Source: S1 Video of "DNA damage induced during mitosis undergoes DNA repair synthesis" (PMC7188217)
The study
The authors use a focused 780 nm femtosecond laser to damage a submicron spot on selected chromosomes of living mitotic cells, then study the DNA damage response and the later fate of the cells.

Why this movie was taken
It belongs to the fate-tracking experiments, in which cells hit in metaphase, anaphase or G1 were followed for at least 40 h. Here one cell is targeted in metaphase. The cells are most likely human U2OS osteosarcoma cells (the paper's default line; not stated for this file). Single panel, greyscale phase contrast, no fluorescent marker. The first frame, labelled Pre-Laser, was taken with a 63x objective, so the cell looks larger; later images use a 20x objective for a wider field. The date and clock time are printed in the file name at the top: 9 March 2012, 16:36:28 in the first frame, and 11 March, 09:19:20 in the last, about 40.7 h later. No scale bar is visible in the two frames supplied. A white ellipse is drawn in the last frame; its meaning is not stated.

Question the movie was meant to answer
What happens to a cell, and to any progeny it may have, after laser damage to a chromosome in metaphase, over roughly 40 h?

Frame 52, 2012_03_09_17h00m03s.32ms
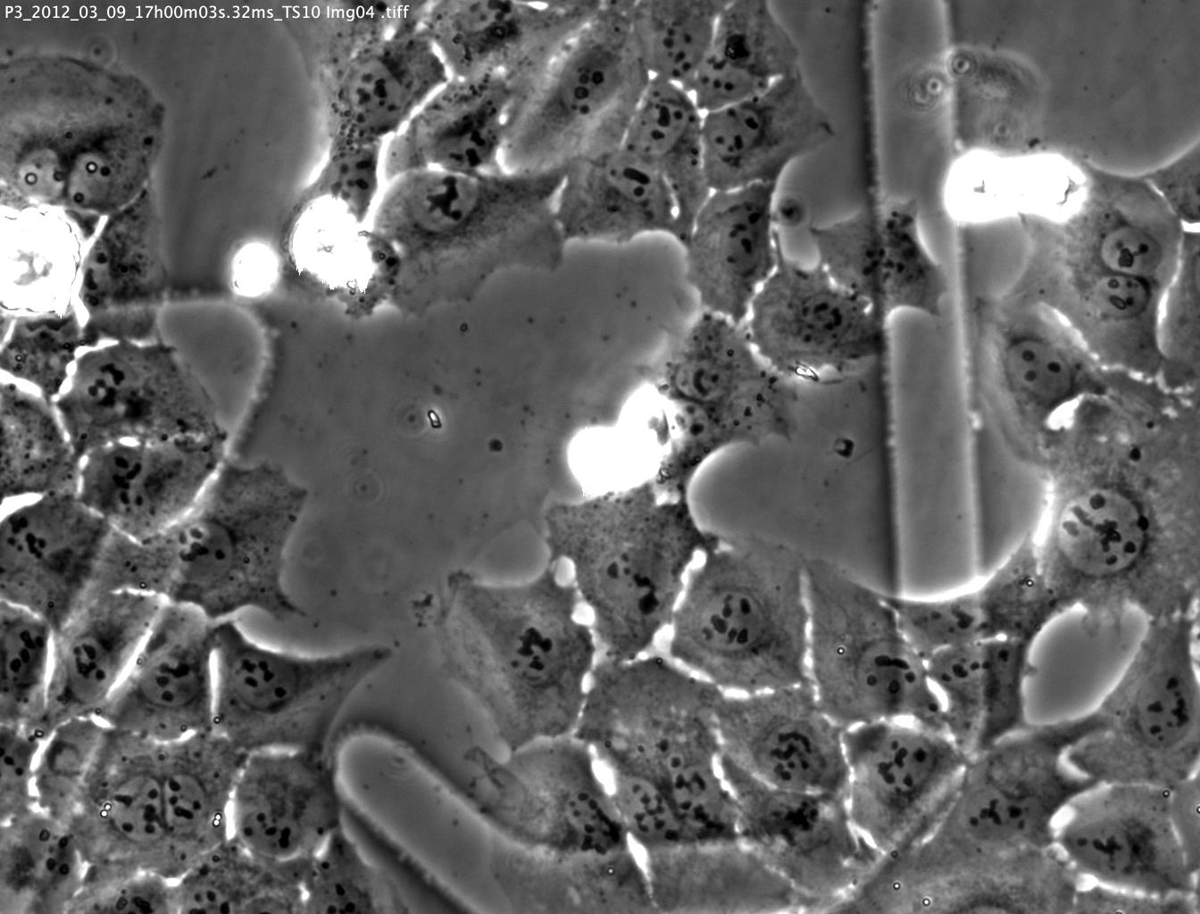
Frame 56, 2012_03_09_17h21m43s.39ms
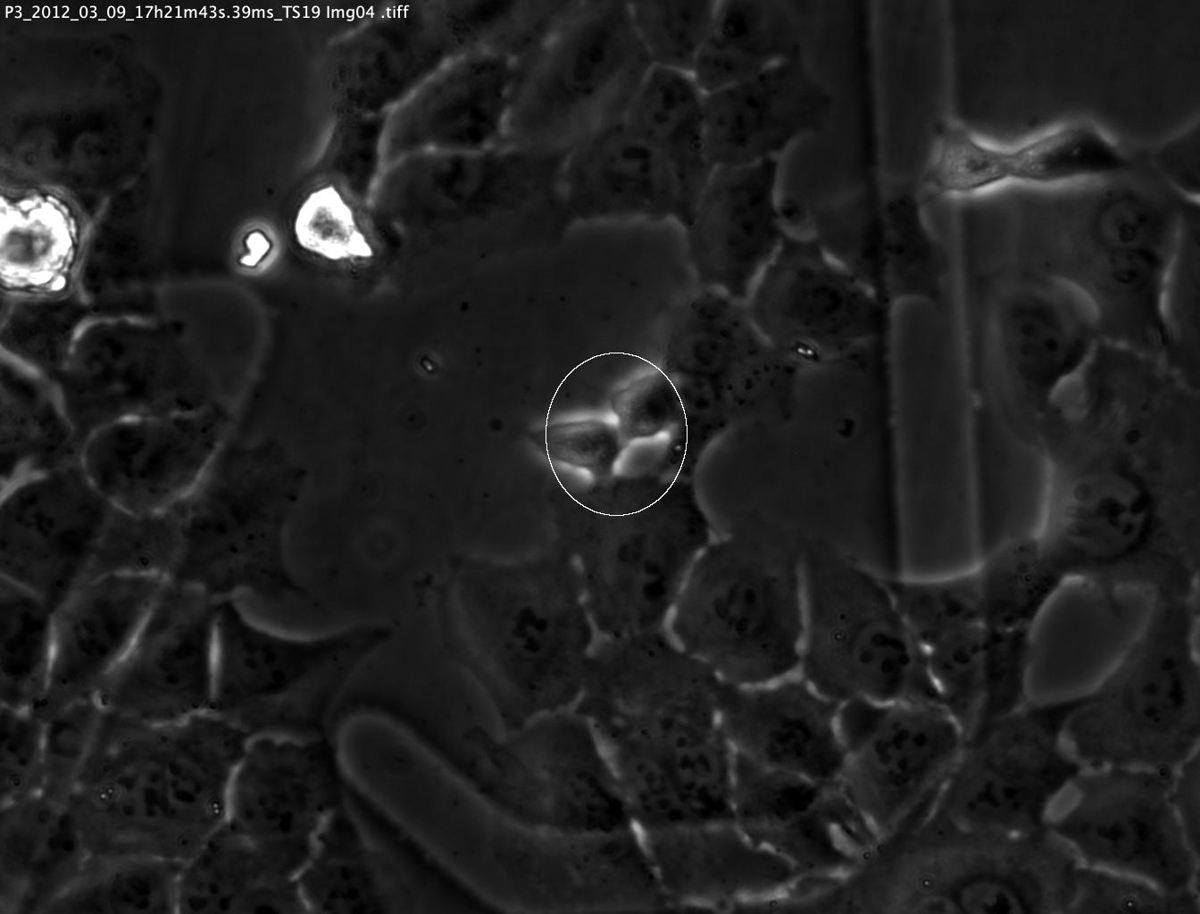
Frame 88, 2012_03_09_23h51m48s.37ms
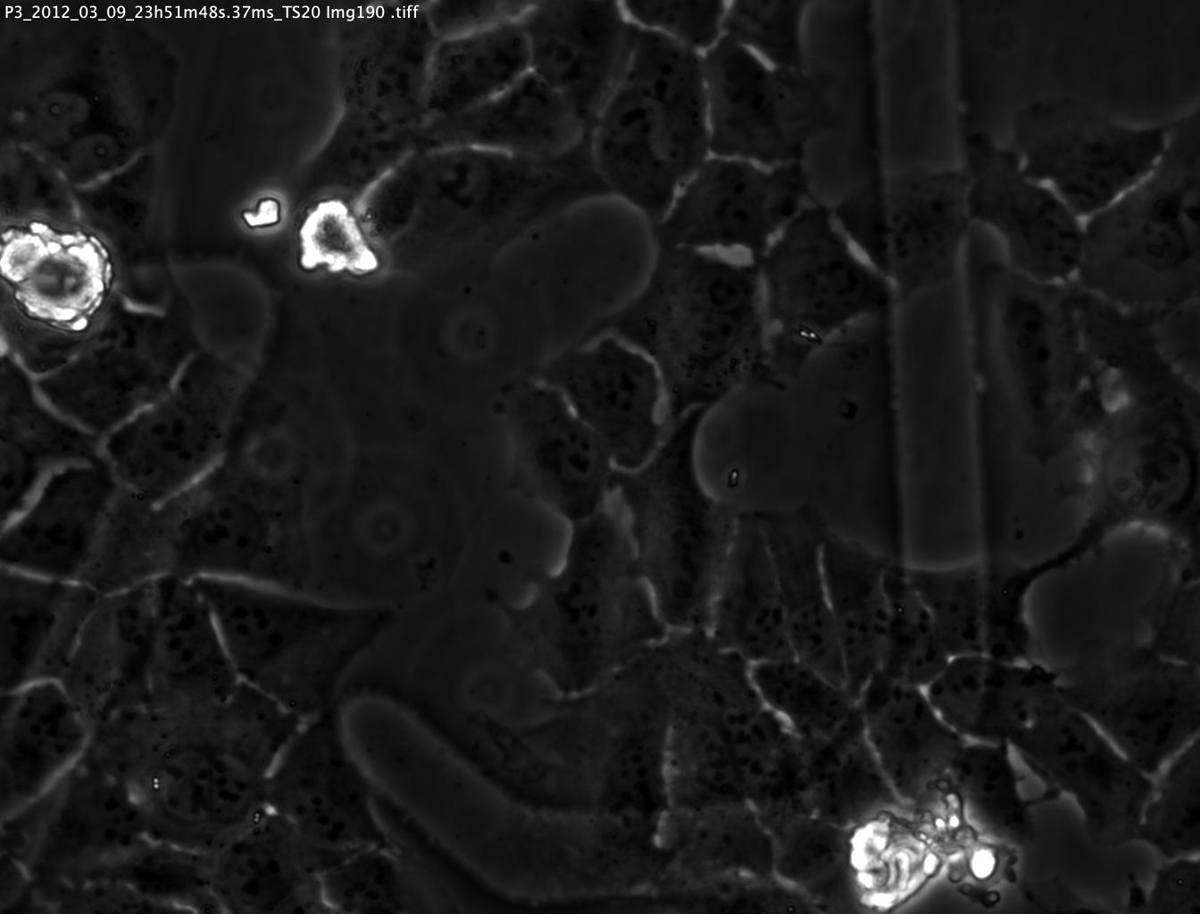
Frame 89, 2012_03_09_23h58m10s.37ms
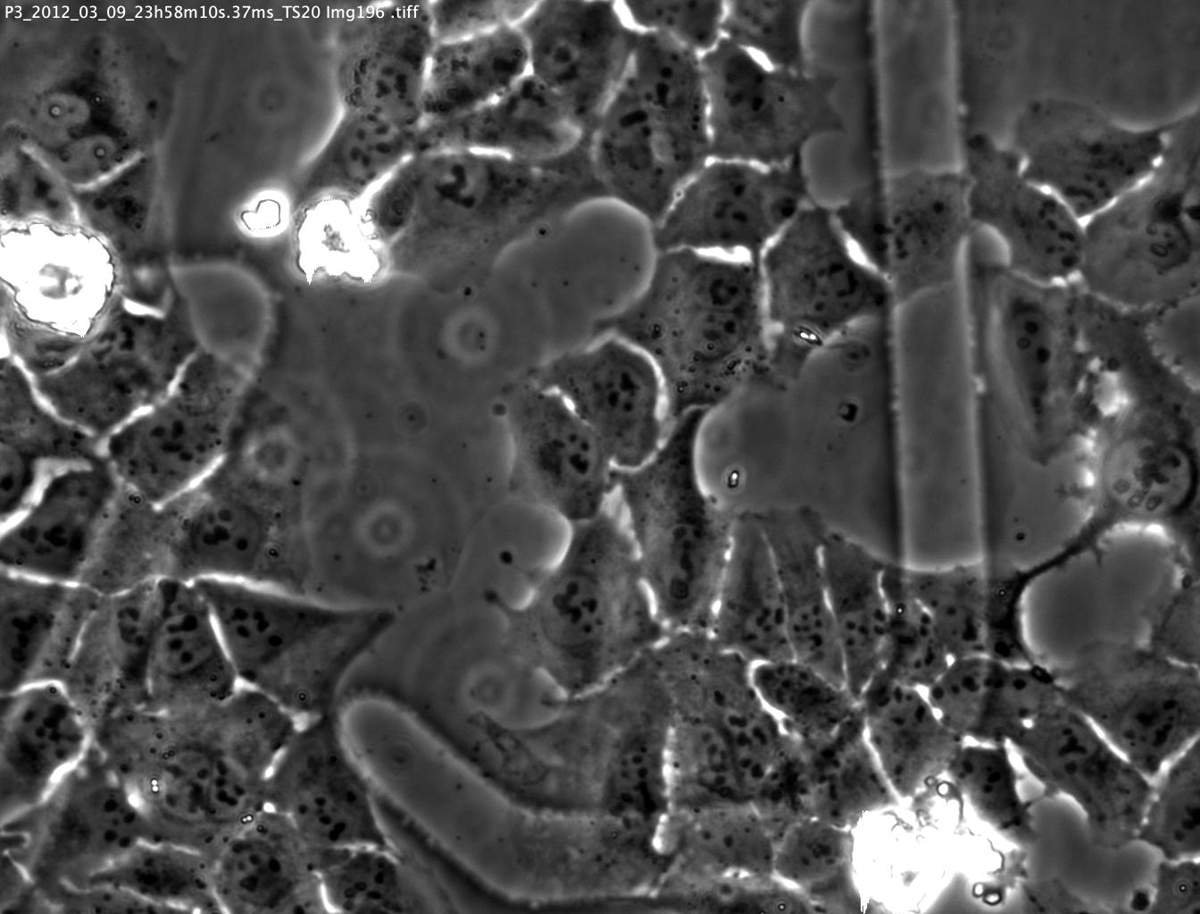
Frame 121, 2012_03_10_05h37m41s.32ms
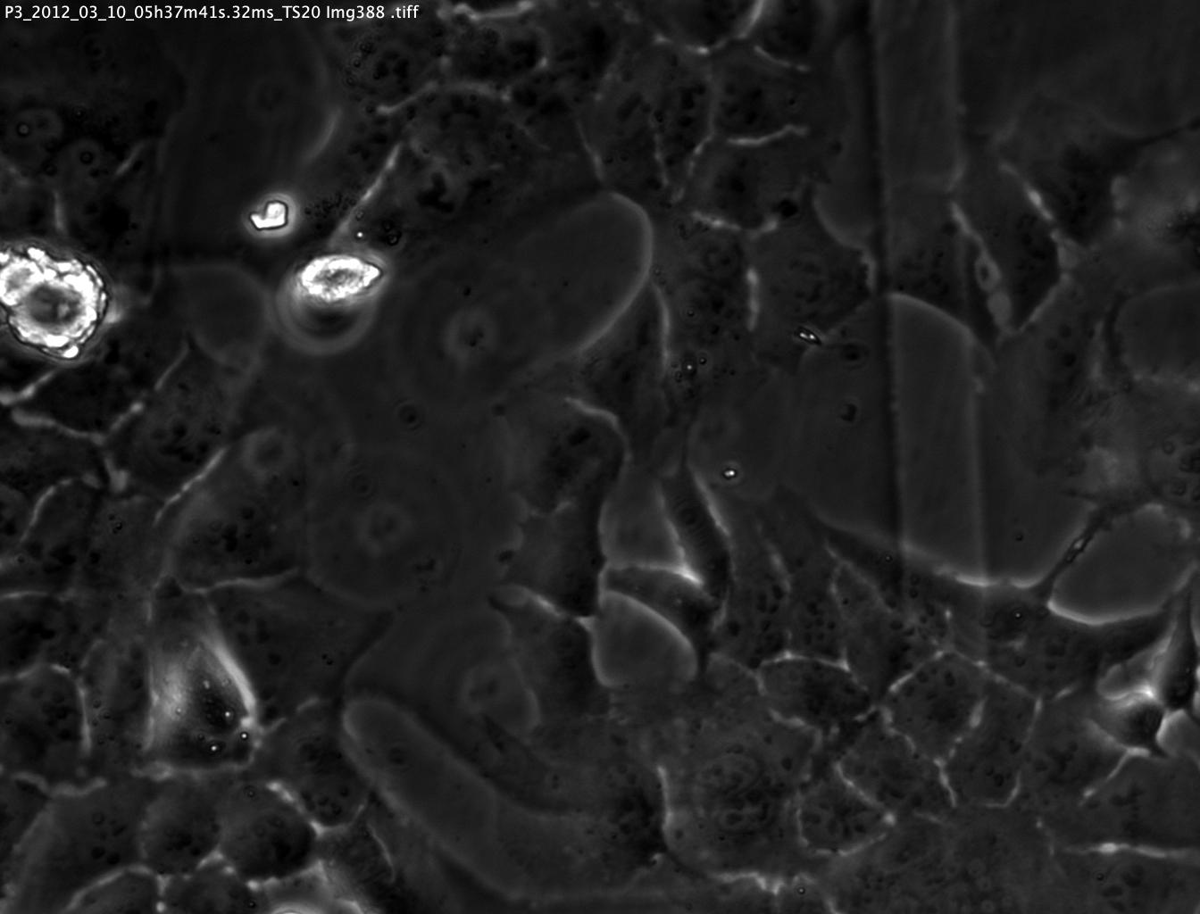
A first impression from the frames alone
Both daughters of the targeted metaphase cell stay in interphase well over a day, then divide about 4 h apart. Seen: one daughter is a blebbing pair by 04:47 (frame 233). Its sister splits by 08:42 and its progeny are low by frame 255. Corrected for the skipped clock hour, these come about 35 h and just under 39 h after the targeted division. Neither daughter died and neither arrest was permanent. Known: breaks marked in mitosis are mostly processed in the next G1, and a lesion on one chromatid need reach only one daughter. Inference: a reversible checkpoint delay of different length in the two sisters, possibly from unequal damage inheritance. Slow normal cycling and ordinary sister variability also fit.

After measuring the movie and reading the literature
Sisters of a laser-hit cell divide hours apart
After a laser hit on a chromosome in one metaphase cell, both daughters divided again about 35 and 39 hours later, a result the authors already show and tabulate, and both times fall within the range of their undamaged cells.

The question was whether the two daughters of a cell laser-damaged in metaphase stay unusually long in interphase and divide unequally late, as a reversible checkpoint delay would predict. The decisive tests, sham lineages and a lesion marker, are not in the material, so the cause of the lag is untested.

The observation is right for this one cell. It is one metaphase cell at 16:40 and two joined bodies at 17:00. The daughters flatten at the gap edge and stay neighbours across one shared border. The lower one rounds by frame 229 and is two blebbing bodies at 233; the upper rounds by 249 and is two at 252. The clock jumps 71 minutes across one normal imaging step, but the picture changes no more than in a 12-minute step (correlation 0.86, against 0.24-0.59 six frames apart), so the first reader's one-hour correction is sound. Division came about 34.6-35.1 and 38.5-39.0 h after cytokinesis, 3.9 h apart.

A delay in both sisters is not supported. Undamaged U2OS cells in the same study took 37 +/- 5 h (n=11), so one daughter is slightly faster and one slightly slower than average. "Well over a day" is the normal cycle here. Daughters of damaged metaphase cells that divided average 37.9 h against 36.8 h (P=0.74). That comparison is limited: both daughters divided in only 2 of 26 metaphase sets and both were scored senescent in 10, so timing the dividers leaves out the cells damage affected most.

The narrower idea, a slower damaged sister, stays open and is the authors' own. S4B lists metaphase pairs at 40/36 and 36/36 h (damaged/undamaged), and the text says damaged daughters took longer. The damaged sister is slower in 8 of 9 pairs overall (mean 5.2 h, P=0.011) but five of these were hit in G1; in mitotic pairs it is 3 of 4 (P=0.11). This movie cannot show which daughter carries the lesion.

S3, after anaphase damage, also shows two dividing sisters, about 5.2 h apart. S2 and S4 become single cells early and cannot test it.

This exact cell is Fig 10A, captioned 36 and 40 h. The only addition is technical: its late time labels match the uncorrected clock counted from the pre-laser image and run about 1 h long. The finding is real, within the normal timing range and already published.

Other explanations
1. Unequal inheritance makes the damaged daughter slower. S4B metaphase pairs: 40 damaged/36 undamaged (difference 4, matching this movie) and 36/36 (0), so 1 of 2 shows a lag. Mitotic pairs: 3 of 4 slower, P=0.11. All pairs: 8 of 9 slower, mean 5.2 h, Wilcoxon P=0.011; five of the nine were hit in G1. Fig 8 shows, in fixed cells, that a lesion made in mitosis can be seen in G1 and even 40 h later. Against here: no lesion could be followed in this movie, so carrier identity rests on the authors. About 45% that damage contributed to this lag; compatible with a normal total cycle.
2. Reversible checkpoint arrest in BOTH sisters: about 7%. Against: 0 of 2 cycles exceeds the control range (29-43 h). Not fully excluded, because a fast cell could be delayed into the normal range.
3. Phototoxicity or culture stress over 40 h: could lengthen all cycles, but controls in the same conditions share it; does not explain the lag. About 15% as an added factor, untested.
4. Wrong cells tracked: about 3%; the border is seen in sampled frames and the authors' ellipses and arrows agree.
5. Clock artefact: real for absolute times (1 h), not for the lag.

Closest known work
PMC7188217 (opened, source) is the nearest: same cell, same fates, same 4 h lag, same unequal-damage comparison. Left as new: only the one-hour clock correction of the printed times.
PMC5364389 (opened, passages): in unperturbed cells G1 length correlates between sisters (R=0.53), 41 of 142 mitoses leave a 53BP1 focus in only one sister, and focus-bearing G1 cells have a longer G1. Same idea of damage shared unequally; differs in endogenous S-phase damage, no laser.
PMC7018508 (opened, passages): sister cycle lengths are similar but not identical; no damage.
PMC7401452 (opened, passages): review stating that cells with focally damaged chromosomes can replicate; no sister timing in the passages read.
PMC6478688 (abstract only): asymmetric divisions add cycle-length variability in MDCK cells.

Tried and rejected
Tested whether the skipped clock hour was a real acquisition gap: rejected, correlation 0.86 across it. Looked for a lesion in the 63x metaphase frames that could name the damaged daughter: none could be followed. Looked for undamaged neighbours dividing twice as an in-field control: many divide near 18:30-19:20 and others round late, but crowding, defocus and the field shift at frame 178 prevented lineage assignment, so this control failed. Checked S2 and S4 for a sister lag: both become one cell early, so not testable. Frame number is not a time axis: short bursts just before midnight compress about five frames on both nights. Literature searches gave no closer case.

